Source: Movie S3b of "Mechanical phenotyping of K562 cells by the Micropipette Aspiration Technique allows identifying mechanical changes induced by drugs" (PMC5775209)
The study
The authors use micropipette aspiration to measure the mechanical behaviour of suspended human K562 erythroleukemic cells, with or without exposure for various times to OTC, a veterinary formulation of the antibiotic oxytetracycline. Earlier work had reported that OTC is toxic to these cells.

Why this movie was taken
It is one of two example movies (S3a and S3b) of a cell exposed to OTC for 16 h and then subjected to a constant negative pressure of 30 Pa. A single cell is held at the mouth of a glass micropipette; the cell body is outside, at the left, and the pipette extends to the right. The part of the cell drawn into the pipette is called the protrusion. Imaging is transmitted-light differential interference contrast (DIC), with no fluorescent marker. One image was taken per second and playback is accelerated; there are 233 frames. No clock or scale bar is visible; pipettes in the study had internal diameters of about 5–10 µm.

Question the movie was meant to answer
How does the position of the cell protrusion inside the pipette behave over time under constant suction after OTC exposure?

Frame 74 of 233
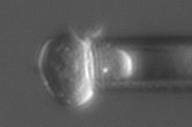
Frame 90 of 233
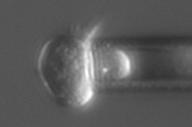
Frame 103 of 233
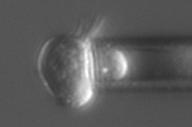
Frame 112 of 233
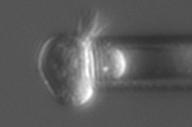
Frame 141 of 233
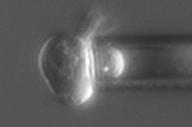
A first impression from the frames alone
The protrusion stalls, pulls back and re-advances under nominally constant suction. Seen: after the loading jump and slowing creep, the tip stalls at about frames 70-78. It withdraws about a quarter of its length by frames 130-136, then advances again to within about 5% of its earlier maximum by frame 207. Established: a passive viscoelastic body under constant load can creep or plateau but should not reverse. Inference: tension in the front cortex rises and then eases, probably through myosin II on actin. The turns are gradual, unlike the one-second steps at frames 7 and 208, so a stepwise pressure artefact is unlikely. The authors report blebbistatin evidence for reversals of this kind. The movie shows less than two full cycles, and the cell's period is longer than in the companion Movie S3a.

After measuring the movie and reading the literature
Sucked-in cell pulls back, then advances again
Held under steady suction, this drug-exposed blood-cancer cell is drawn into a glass tube, slowly pulls itself part of the way back out, then slides in again, and the paper already plots this trace together with its steady pressure record.

Untested first: no myosin or actin was imaged, I could not check pressure at the pipette mouth, and the drug experiments are the authors', not mine. Everything I measured concerns one cell and one retreat.

The reversal is real. After suction is applied at frame 7 the tongue creeps inward, turns at frame 76, withdraws 9.1 pixels by frame 133 and regains about 95% of its maximum by frame 207. Track scatter is about 0.06 pixel and the pipette wall moves at most 0.4 pixel, so noise and drift do not make it.

Of five other movies, two reverse clearly: S3a smoothly, with shorter half-cycles (41, 44 and 32 s against 57 s), and S2 with blebs. S4 dips by one pixel; the untreated S1 never drops in 99 s, too short to exclude a slow cycle.

The explanation offered, cyclic actomyosin tension, is the authors' own. This cell is the black curve of Fig. 7a: seven landmarks match with one scale factor (r = 0.9997). That figure supplies two of the requested tests. Pressure is flat near -30 Pa through the retreat, and the same cell does not reverse after blebbistatin. Reversals vanish in 3 of 3 cells plotted. Myosin II dependence is therefore well supported; a stretch-sensitive cycle in the cap is inferred.

Evidence pulling the other way: the drug run always came second, and in the one cell repeated without drug the first retreat roughly halved, although it still oscillated. One blebbistatin cell plateaus rather than growing as a clear power law. Untreated cells reverse too, so the movie cannot assign the behaviour to OTC.

The drop at frame 208 is marked in the figure as pressure release; the last 26 frames are recoil.

The figures carry labelling conflicts. The Movie S3 legend gives 16 h of OTC for both movies, but Fig. 7a, which is S3b, says 6 h; Fig. S13, whose first run looks like S3a, says 12 h (a likely match by eye). Fig. 3's last panel is marked 120 s but fits frames about 199-207. The mechanics are unaffected; exposure and cycle times read from these labels are not secure.

Nearest outside work opened: suspended fibroblasts under constant force contract slowly over minutes, and blebbistatin stops it. I do not claim a link between outer surface projections and the tongue, because the two sides disagree in S3a.

Verdict: sound observation, supported interpretation, already plotted and tested in the source paper.

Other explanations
Pressure drift: about 3%. The plotted record is flat while the tip moves 2 um; known pressure steps move the tip abruptly. A changing leak between gauge and mouth is not excluded; no passive bead test exists. 
Pipette or stage drift: about 1% (wall at most 0.4 px). 
Bleb and cortex-repair cycle: about 6%. No fast forward step, unlike S2; the authors concede blebs below resolution. 
Volume change or nucleus jamming: about 2%; not measured. 
Passive creep alone: rejected, since it should not reverse under constant load (established mechanics).

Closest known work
PMC5775209 (opened): same trace, same pressure record, same proposed mechanism; nothing of the reversal is left as new. PMC4275901 (opened, passages): suspended 3T3 fibroblasts under an optical force clamp show slow irregular contractions, possibly oscillations, over minutes; 100 uM blebbistatin prevents contraction and cells elongate. Differs in cell type, pulling method and regularity. PMC3982451 (not opened, abstract opening): heated HL60 cells in an optical stretcher. Brugues et al. (ref. 61 of the source) was not found by search and not opened.

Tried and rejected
Fringe coupling to the cycle: signs disagree between sides in S3a. Bright inclusion near the mouth as a marker of inner flow: its window picked up the tip cap at early frames, so not used. Tip tracking in S2 failed twice. Tracking in S5 failed once and then worked until the tip merged with the body. First drift script failed and was rerun; vertical registration at the rim gave shifts up to about 2.5 px, probably following cell texture, so the wall was used. Dependence on OTC from this movie: dropped, since untreated cells also reverse.

